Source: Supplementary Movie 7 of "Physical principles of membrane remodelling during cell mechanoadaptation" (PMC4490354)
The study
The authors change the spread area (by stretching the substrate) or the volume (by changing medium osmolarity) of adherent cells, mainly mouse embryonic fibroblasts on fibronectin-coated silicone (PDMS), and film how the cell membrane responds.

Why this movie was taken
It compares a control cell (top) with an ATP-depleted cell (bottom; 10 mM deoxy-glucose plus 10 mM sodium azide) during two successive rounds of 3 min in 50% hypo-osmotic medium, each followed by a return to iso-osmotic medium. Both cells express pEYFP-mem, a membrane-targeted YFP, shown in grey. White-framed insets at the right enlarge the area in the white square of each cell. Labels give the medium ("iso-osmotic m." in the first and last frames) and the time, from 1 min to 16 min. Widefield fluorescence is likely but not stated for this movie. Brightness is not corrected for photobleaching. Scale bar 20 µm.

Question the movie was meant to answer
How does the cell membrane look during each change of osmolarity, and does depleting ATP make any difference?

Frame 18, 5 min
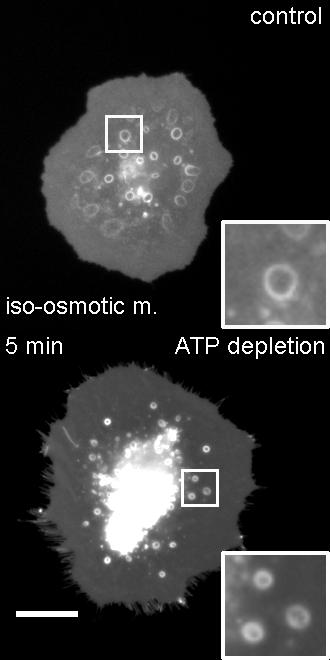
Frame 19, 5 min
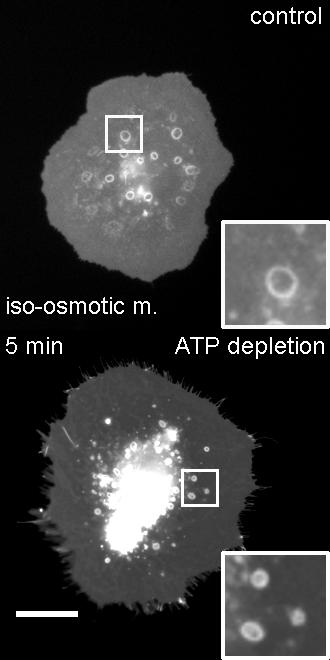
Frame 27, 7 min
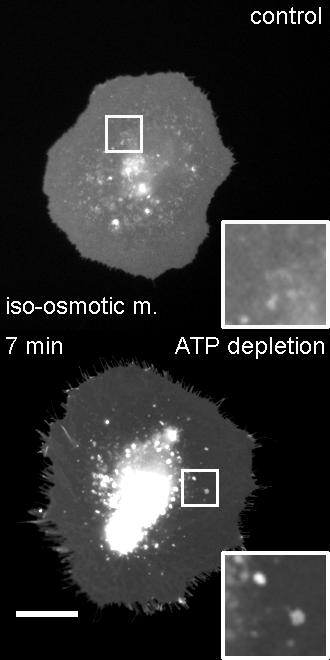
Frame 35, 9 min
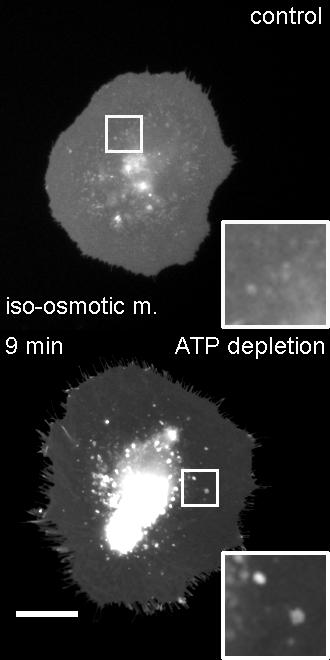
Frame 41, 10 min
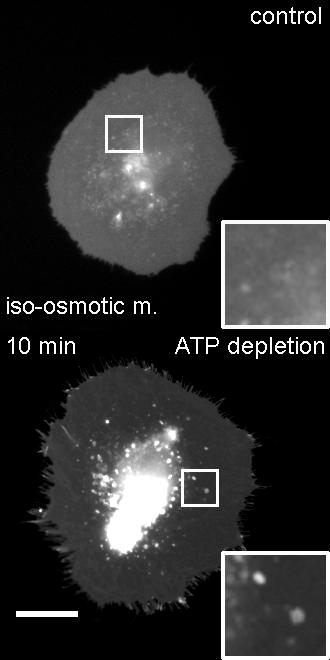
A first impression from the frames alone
Without ATP, second-round dilations reopen at first-round sites; the control mostly uses new sites. Frames: the rings at 14 min in the depleted cell largely overlie those at 5 min, including all three inset sites and several isolated ones. The notes measured about four fifths within 1 µm, against about 3% by chance, and only one of about fifteen in the control. Inference: ATP may be needed to erase the mechanical memory of where the membrane buckled, either because unrecovered membrane stays linked to the ventral surface or because the cortex and adhesion pattern is frozen. The background asks about appearance and ATP dependence, not site memory. Limit: one cell per condition.

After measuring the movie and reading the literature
Control dilations also reopen at old sites
Water-filled membrane pockets come back at the same places in the one energy-starved cell filmed (16 of 20), but once a 3 µm drift is removed they also do so in the one normal cell (10 of 16), so the claimed sharp ATP-dependent difference is mostly a drift artefact.

Limits first: there is one cell per condition, no actin channel, and no movie with a third cycle or restored ATP, so causes cannot be tested here.

When swollen cells return to normal medium, expelled water is trapped beneath them and lifts the membrane into round dilations. The first reader saw the second set reappear at old places in the ATP-depleted cell but not in the control, and proposed that ATP erases a memory of position.

The first half is real. In the depleted cell, which barely moves, 16 of 20 second-round rings lie within 1 µm of a first-round ring; displaced positions give less than one.

The second half is mainly a registration error. The control drifts about 3 µm between releases, three times the matching distance. Standard registration misses this because the drawn square and inset stay still. Two fits to the cell outline agree on it, and the rings alone pick nearly the same shift. Corrected, matches rise from 0 to 10 of 16. Because these centres were read by eye, I added automatic detection: 0 to 1 matches uncorrected, 3 to 6 corrected, about 0.1 to 0.4 expected. It finds fewer rings and gives lower fractions, and whole-pixel correlation was inconclusive. The proportions 10/16 and 16/20 do not differ detectably, although more first-round sites reopen without ATP (16/19 v 10/21, p=0.02). A quantitative ATP effect remains possible.

Why do sites recur? In the depleted cell most sites still carry a bright remnant. The paper reports that such collapsed dilations persist and that existing invaginations act as seeds (Figs 5 and 7). Re-inflation is therefore the likely cause (inference), though one inset site reopens with no visible remnant.

In the control, reused sites are slightly bright until frame 41 (0.24 v 0.10, p=0.03) and at background in the second hypo-osmotic pulse. A lasting actin-poor pattern is plausible: the authors place dilations at such sites, and Fig. 2h and Supplementary Fig. 4b show examples. Hidden remnants are about as likely. In Movie 6, puncta recur after flattening by stretch, clearly without ATP (27% v 8%) and weakly in the control (18% v 6%).

The nearest work is the source paper itself. What is left is a count in one control cell, suggesting that a normal cell may also keep its sites. Several drift-corrected cells with an actin marker would be needed.

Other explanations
1. ATP is needed to erase site memory (the reader's idea). For: more first-round sites reopen without ATP, 16/19 v 10/21, p=0.02. Against: the control also reuses sites far above chance; the depleted cell keeps bright remnants. About 8% for erasure as stated; 35% for some quantitative ATP effect. Needs many cells and ATP restoration; cannot be run here.
2. A lasting low-actin or adhesion pattern sets sites in the control. For: the paper says both structures form at sites of low cytoskeletal density; Fig. 2h and Supplementary Fig. 4b insets show dilations in actin-poor spots; the ten reused control sites are at background contrast at frames 44 to 53 (medians 0.06 to 0.11 v 0.09 to 0.11). Against: untested in this cell. About 45%.
3. Faint membrane remnants also seed the control. For: reused sites stay slightly bright until frame 41 (0.24 v 0.10, p=0.03). Against: gone in hypo-osmotic medium (p 0.15 to 0.87), and remnant brightness does not predict reopening. Bleaching and focus could hide them. About 40%.
4. Chance overlap in a restricted zone. Nulls give under one match. Under 3%.
5. Pre-existing vesicles mark the sites. Control sites at frame 17 have contrast 0.13 v 0.09, p=0.08. About 10%.

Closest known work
Nearest, opened: PMC4490354 (source). Same: same movie, collapsed dilations persist without ATP and existing invaginations seed new dilations. Differs: seeding was tested with stretch reservoirs then osmotic release. Left as new: only a count, in one control cell, of dilations reopening after near-complete resorption.
PMC10569792 (opened by keyword search only, no match for same site/location/place/position, ATP, second stretch, VLD): actin-driven flattening of stretch-compression evaginations (abstract). Differs: recovery, not position.
PMC9944300 (abstract opening only, not opened): inverse-bleb giant vacuoles; no site memory in what was shown.
Searches in checks gave no paper on site reuse of such dilations.

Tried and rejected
Ordinary phase correlation found no drift because it locked on to the fixed square and inset; rejected after masking overlays. Whole-pixel correlation of control rings was inconclusive. Tiled correlation in Movie 6 gave near-zero peaks in most depleted tiles but only some control tiles. Control remnant brightness at frame 53 did not favour reopened sites (p=0.08, lower at reopened sites). An earlier statement that control sites carry no remnant is narrowed: a weak excess lasts to frame 41. Brightness jumps at frames 15, 18, 42 and 54 are display, exposure or refocusing changes (inference), so only local contrast was used.

